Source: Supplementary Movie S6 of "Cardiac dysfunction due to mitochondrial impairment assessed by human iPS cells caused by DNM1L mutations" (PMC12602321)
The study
The authors made induced pluripotent stem cells from two children with different DNM1L missense mutations, turned them into cardiomyocytes, and compared their mitochondria, calcium handling and beating with cardiomyocytes from a healthy control line. DNM1L encodes Drp1, a protein involved in mitochondrial division.

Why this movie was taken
It is one of 15 representative movies for the motion analysis, apparently three cell lines (control, patient 1, patient 2) each at five isoproterenol conditions (before drug, 0.03, 0.1, 0.3 and 1.0 µM). Isoproterenol is used to stimulate beating. The file has no individual label; by file order it is probably patient 1 (p.Leu406Ser) before the drug, but line and dose are unsure. Single-panel phase-contrast view of a cultured cell layer, with no fluorescent marker; grey levels do not report any molecule. Filmed with an SI8000 live imaging system, 4× objective; recordings were 10 s at 150 frames/s. The file has 300 frames, so its playback timing is not certain. No clock is printed. Scale bar 200 µm.

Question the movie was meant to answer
How do the cells move as they beat, that is, how often, and how fast are contraction and relaxation?

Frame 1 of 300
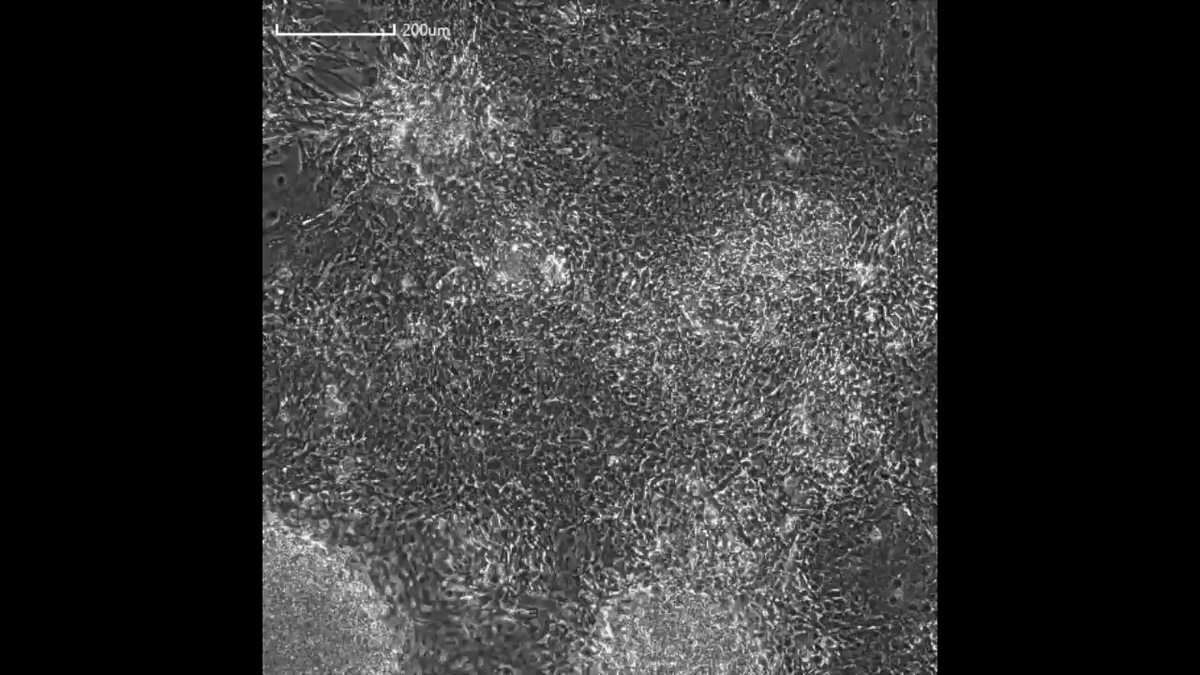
The culture is a crowded sheet of cells differentiated from iPSCs, intended to be cardiomyocytes and probably carrying the Drp1 Leu406Ser variant before drug. In such cells, spontaneous depolarisation spreads through gap junctions. Calcium entering through L-type channels triggers more release from the sarcoplasmic reticulum, and myosin shortens the sarcomeres. SERCA and sodium–calcium exchange then clear the calcium so the cells relax. Mitochondria supply most of the ATP for both steps, and Drp1 divides mitochondria, so faulty division could plausibly alter beating; isoproterenol, through β-receptors, cAMP and PKA, tests the reserve by normally raising rate and speeding relaxation.

The cells here form a nearly continuous but uneven tissue. Small, tightly packed cells join several thicker mounds, including a dense, round-edged aggregate, while elongated cells or bundles fan out from one mound beside a sparse, flat area. That fan suggests cells aligned along tension, though some could be non-muscle cells such as fibroblasts. Phase contrast shows cell borders and thickness, not sarcomeres, calcium or mitochondria. One still cannot tell whether the sheet is resting or mid-contraction; displacement of these cells in later frames will show that, and whether the mounds pull together or independently.

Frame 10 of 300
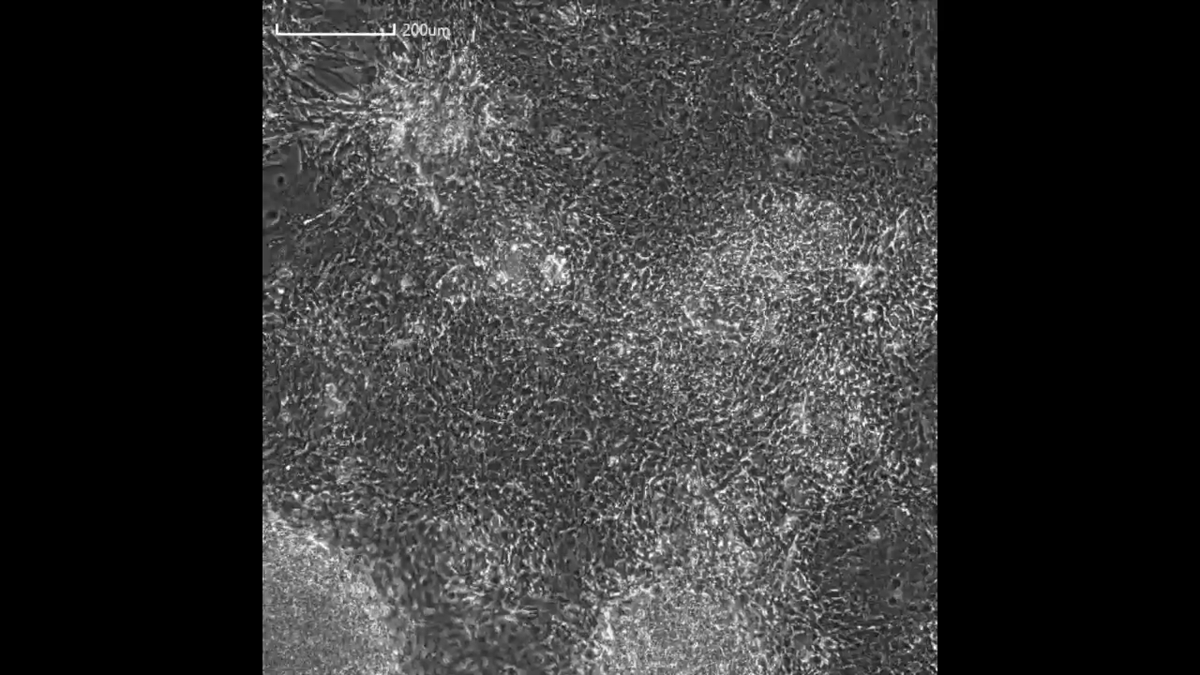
The sheet is most likely relaxing from a beat already under way when the movie starts. The cells hold still until about frame 5, then slide together. By frame 10 the rounded pair has moved about 2 µm away from the dense aggregate, the fan mound and the curved border beside it have slipped about 3 µm back toward the fan, and cells between the aggregate and the second large mound have moved about 3–4 µm away from the aggregate. The bright cluster and the isolated cell's tip barely move, so this is tissue deforming and not the whole dish drifting.

Such a shared glide after a short hold is what calcium removal would produce: SERCA and sodium–calcium exchange lower cytosolic calcium, cross-bridges let go, and stretched neighbours help restore length. Phase contrast shows the movement and not the calcium. These nine frame steps last 0.3 s if the file spans the full 10 s, or about 60 ms at the camera rate.

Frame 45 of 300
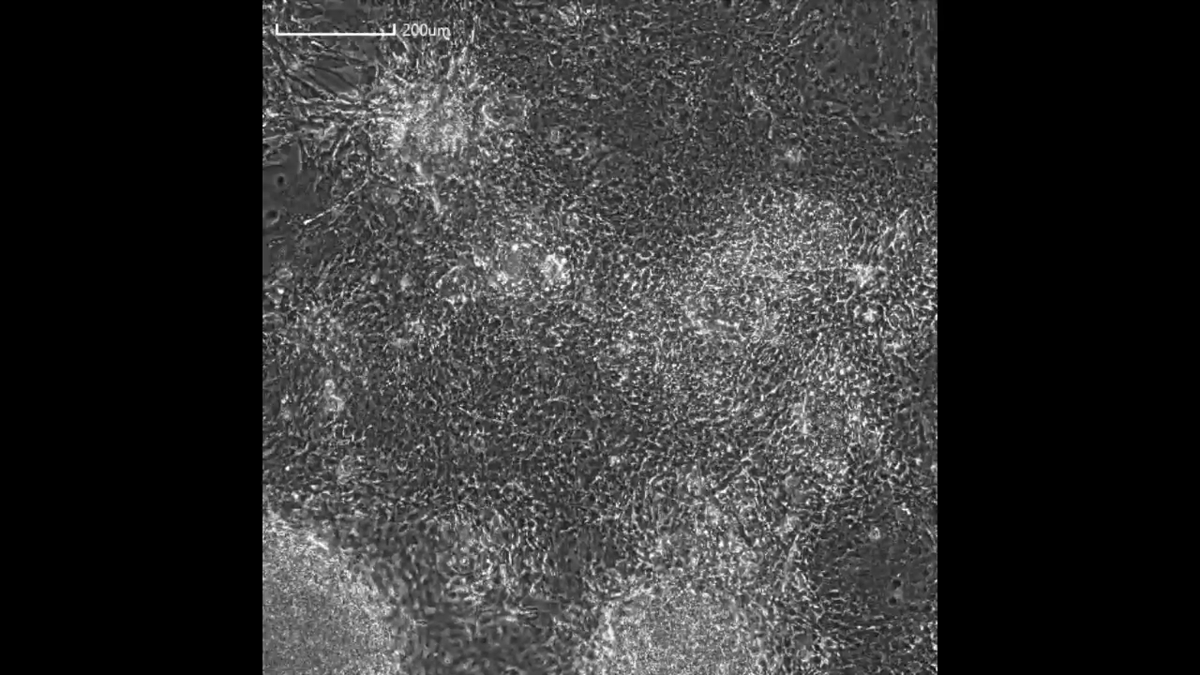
The sheet finishes relaxing and then rests, so its cardiomyocytes have probably returned to diastolic calcium with few cross-bridges pulling. Up to about frame 18 the rounded pair slides a further 4–5 µm away from the dense aggregate, and the fan mound and curved border complete their last 2 µm or so. The movement slows as it goes, as expected when the last tension fades and elastic recoil brings cells to resting length. The bright cluster hardly shifts.

From about frame 18 to frame 45 the cells keep their places. Outlines sharpen slowly during this time, but without displacement, so that is compression catching up and not a weak twitch. The rest so far lasts about 0.9 s if the file spans 10 s, or 0.18 s at the camera rate. During it, spontaneously active cells would be drifting toward their next action potential. A pause like this is normal in healthy iPSC-derived cardiomyocytes and does not itself point to Drp1.

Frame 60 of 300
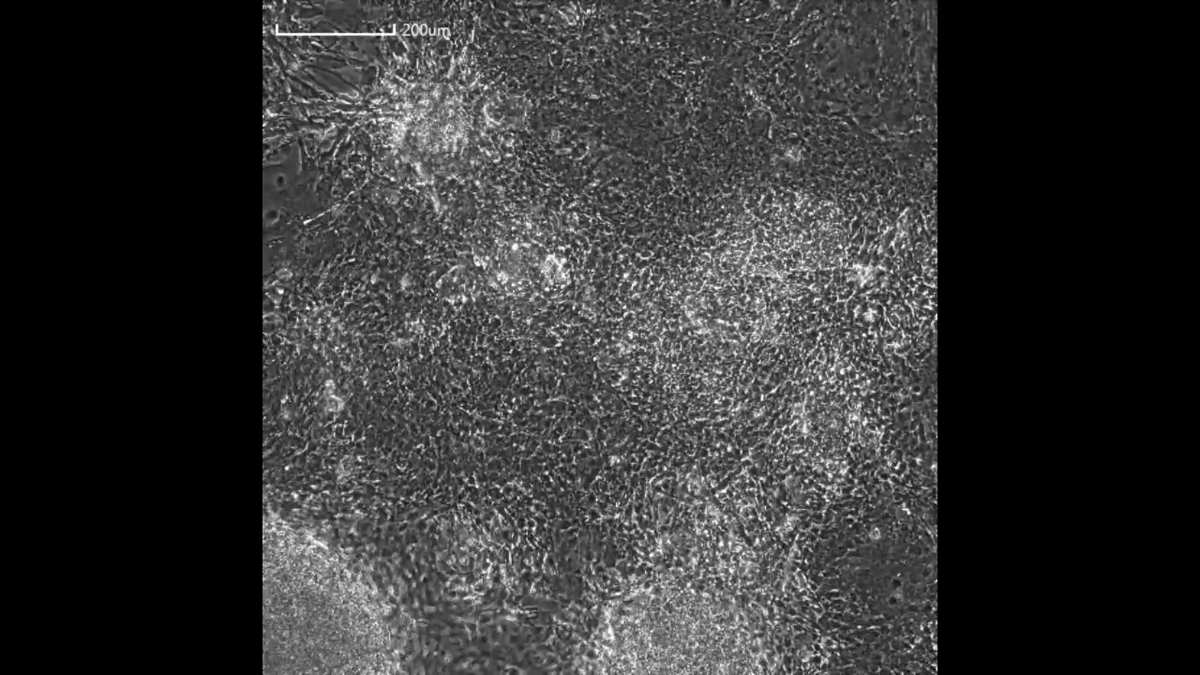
The sheet rests until frame 59, and then a contraction starts. In the single step to frame 60, the fan mound and the curved border beside it shift 1.5–2 µm away from the fan, and cells between the dense aggregate and the second large mound move 1–2 µm toward the aggregate. The rounded pair has moved only about 0.5 µm, and the bright cluster almost not at all. Several distant patches start together with their own directions, so this is local shortening across a coupled sheet, not drift.

The likely cause is an action potential spreading through gap junctions, with L-type calcium entry triggering release from the sarcoplasmic reticulum and myosin beginning to pull. Neither voltage nor calcium is visible here. The preceding rest, from about frame 18 to 59, lasted about 1.4 s if the file spans 10 s, or 0.27 s at the camera rate. One onset does not yet give a beat rate.

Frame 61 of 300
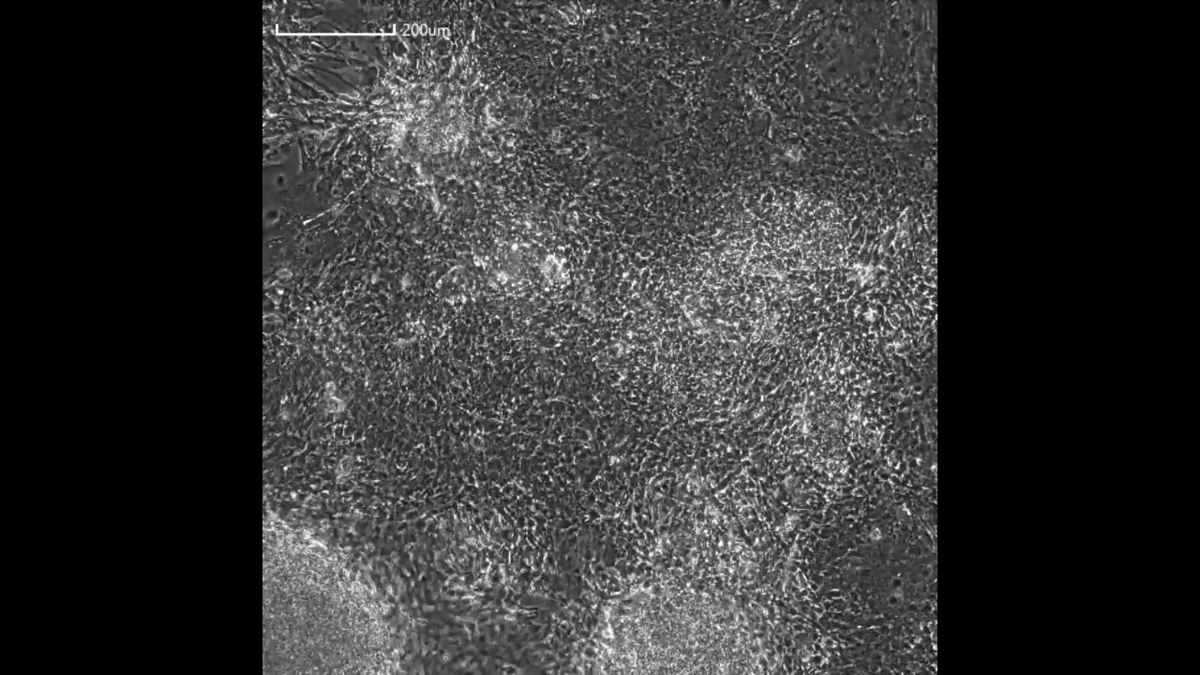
The cells contract strongly in this one step, which includes some of the fastest shortening of the beat. Average displacement across the sheet doubles to about 1.7 µm. The rounded pair now joins in and moves about 2.5 µm toward the dense aggregate, the curved border by the fan mound goes from about 1.8 to 3.7 µm, and the cells along the aggregate's rim slide nearly 3 µm. The bright cluster stays within 0.3 µm of its resting place, and the streak-like cells move about 1 µm at most.

Most of the calcium released probably reached the myofilaments within the last few tens of milliseconds, so many cross-bridges are now pulling at once. The pair starts later than the fan mound. That could be later activation, or slack and stretch being taken up before the pull reaches it. The step lasts 33 ms if the file spans 10 s, or 7 ms at the camera rate.

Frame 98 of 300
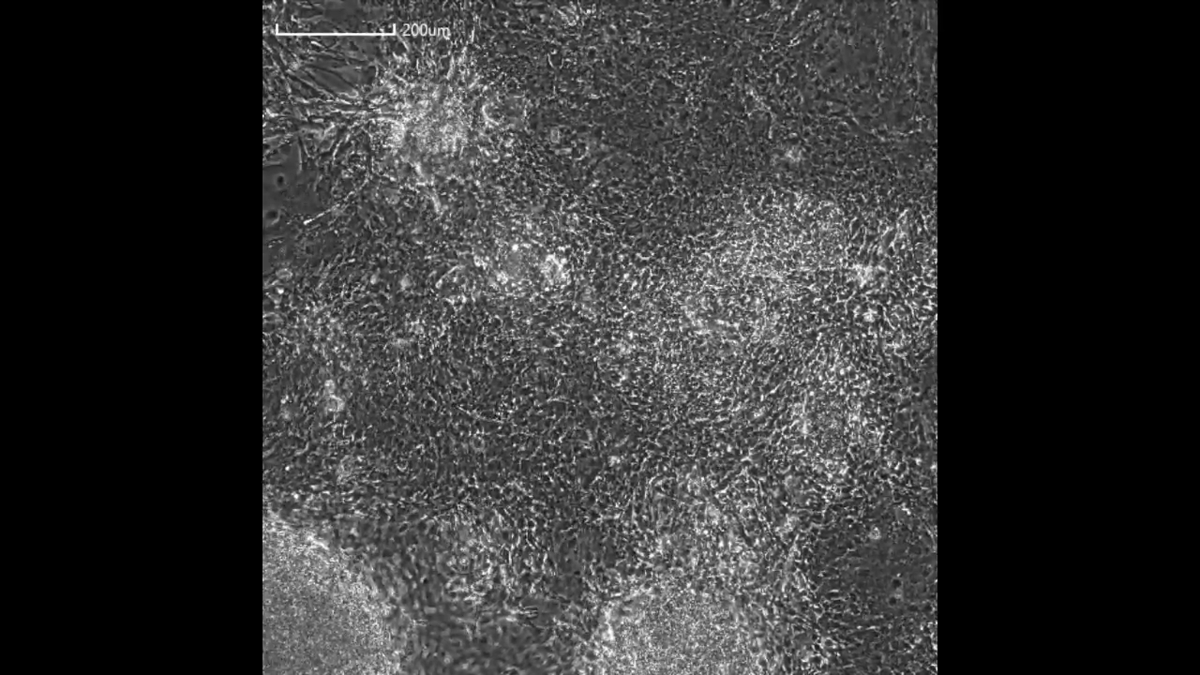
The sheet completes a full beat and returns to rest. Shortening peaks at about frames 65–66, with a mean displacement of about 2.5 µm. The rounded pair is drawn about 9 µm toward the dense aggregate, the fan mound and curved border move about 5 µm away from the fan, and some cells between the aggregate and the second large mound move up to 12 µm toward the aggregate. The cells hold this position to about frame 68, are half relaxed by about frame 72, and are nearly back by frame 79. They then stay still to frame 98.

Shortening takes about six steps and recovery over ten, with peak relaxation only about a third as fast as peak contraction. That fits rapid calcium release and slower pumping away. At the camera rate the rise would take only 40 ms, which is very quick for these cells; 0.2 s, if the file spans 10 s, is more plausible. The bright cluster and the aggregate's core move 1 µm or less.

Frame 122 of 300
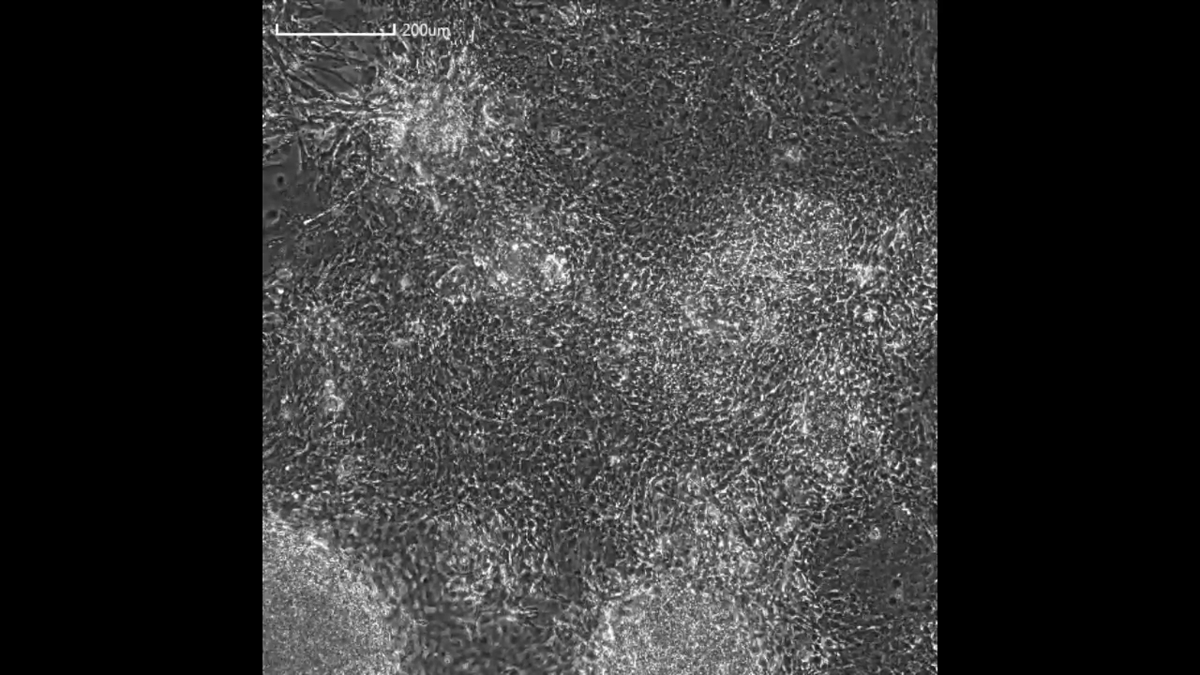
The sheet rests until frame 121, and at frame 122 the next contraction begins. The fan mound and the curved border shift about 0.9 µm away from the fan, and cells between the dense aggregate and the second large mound move about 0.4–0.5 µm toward the aggregate. The rounded pair has not yet moved. The directions match those of the beat that began at frame 60, as expected if the same pacemaker activity again recruits the same pattern of muscle and stiffer tissue.

The two onsets are 62 frames apart. That is about 2.1 s, or 29 beats per minute, if the file spans 10 s, against roughly 145 per minute at the camera rate. The slower rate is more plausible for cells before drug. Between beats the cells were still for about 1.4 s, probably at diastolic calcium while pacemaking cells depolarised toward threshold. The interval alone says nothing about Drp1.

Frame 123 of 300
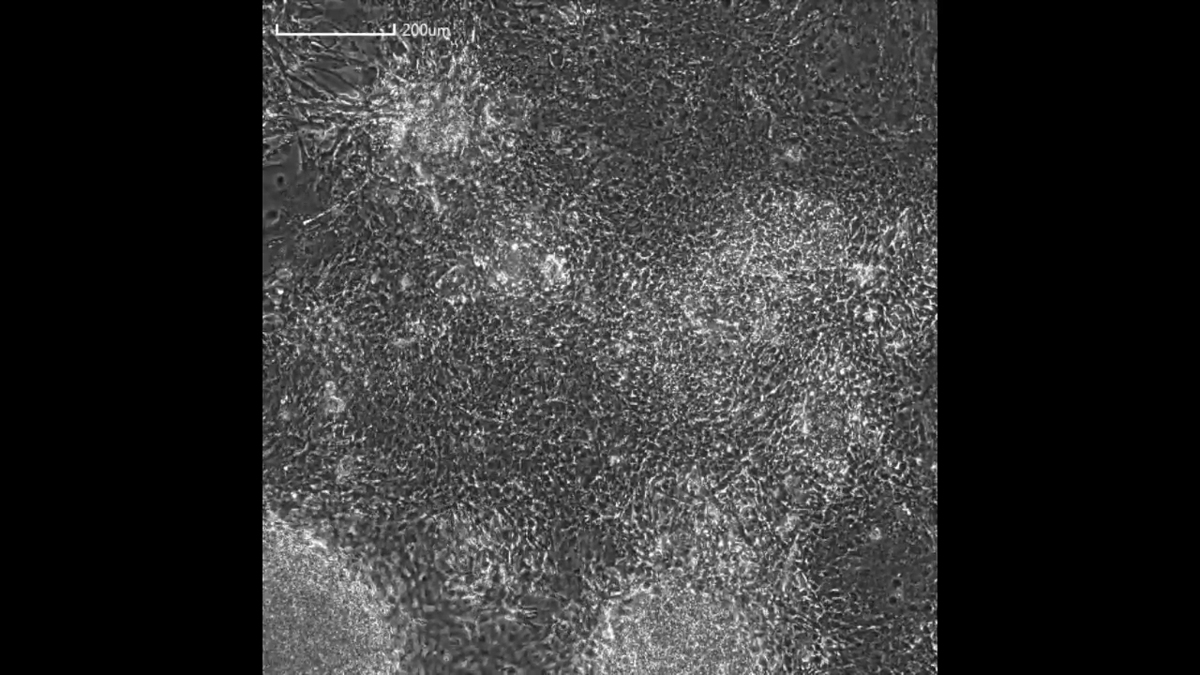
The cells make the fastest part of their contraction in this single step. The curved border by the fan mound goes from about 0.9 to 3.2 µm from rest, the cells along the dense aggregate's rim slide nearly 3 µm, and the rounded pair, still at rest one frame ago, moves about 2 µm. Average displacement rises by about 1.1 µm. The bright cluster stays in place and the isolated cell's tip moves only about 0.4 µm.

So steep a rise fits many coupled cells receiving their calcium almost together and recruiting cross-bridges at the same moment. It gives a mean speed of about 30 µm/s if the file spans 10 s. At one sample every 33 ms, the true peak could be higher. The rounded pair again follows the fan mound by about a frame, as in the previous beat, so the delay belongs to the tissue.

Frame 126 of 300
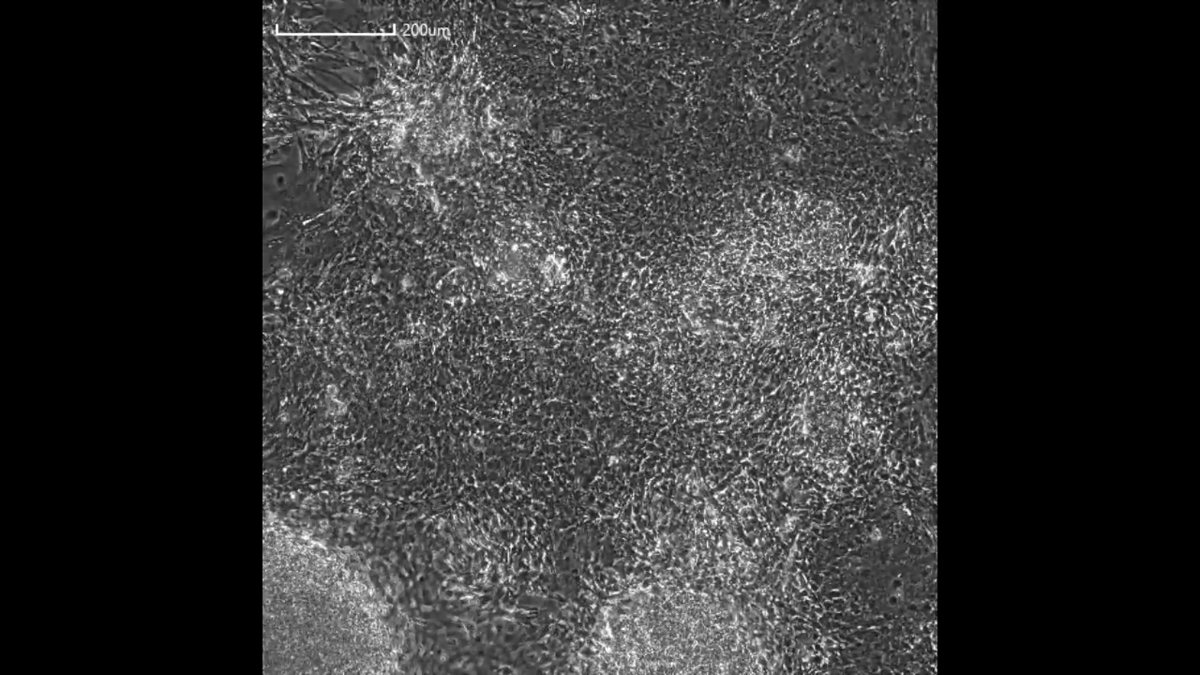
The sheet approaches the peak of its contraction, and shortening slows as it gets there. The rounded pair is carried about 5 µm further toward the dense aggregate, to about 7.5 µm from rest. Cells between the aggregate and the second large mound move another 2–3 µm toward the aggregate, and the curved border gains 2 µm. Average displacement reaches about 2.4 µm, with each step smaller than the one before. The bright cluster and the isolated cell's tip remain within about 1 µm of rest.

Cross-bridge force is probably now being balanced by stretched neighbours, cell attachments and stiff mounds, so the cells stop shortening even if calcium is still high. The moving patches are separated by nearly still ones, which shows that the tissue is pulled unevenly and not shortened as one plate. These three steps last 0.1 s if the file spans 10 s.

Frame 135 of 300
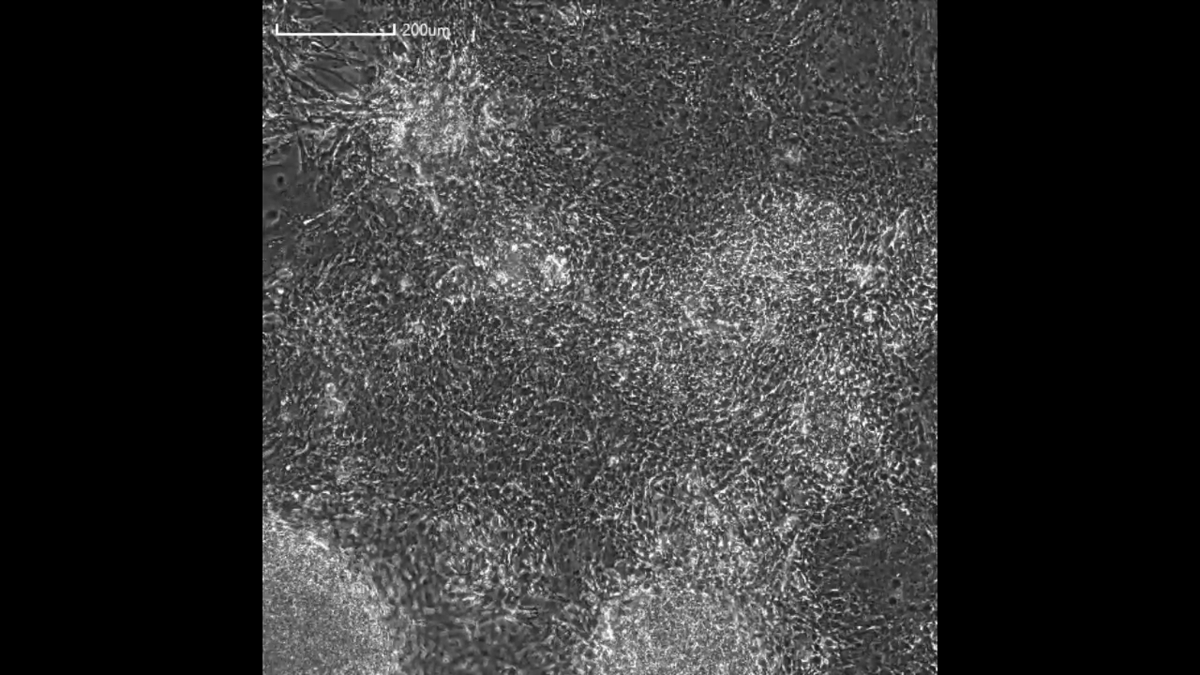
The cells pass from peak contraction into relaxation. They hold near maximum to about frame 130, with the rounded pair almost 9 µm from rest, toward the dense aggregate. From frame 131 they let go. By frame 135 the pair has returned about 4 µm, the curved border about 3 µm and the cells between the mounds 3–4 µm, leaving about 40% of the average displacement.

Release is uneven. Cells along the aggregate's rim are already back in place while the rounded pair is only about half way, some three frames later. The pair may lie among cells that clear calcium more slowly, or it may be held by neighbours that are still tense; these frames cannot separate the two. The short plateau fits calcium staying high enough to keep cross-bridges cycling before SERCA and sodium–calcium exchange lower it. The interval lasts 0.3 s if the file spans 10 s.

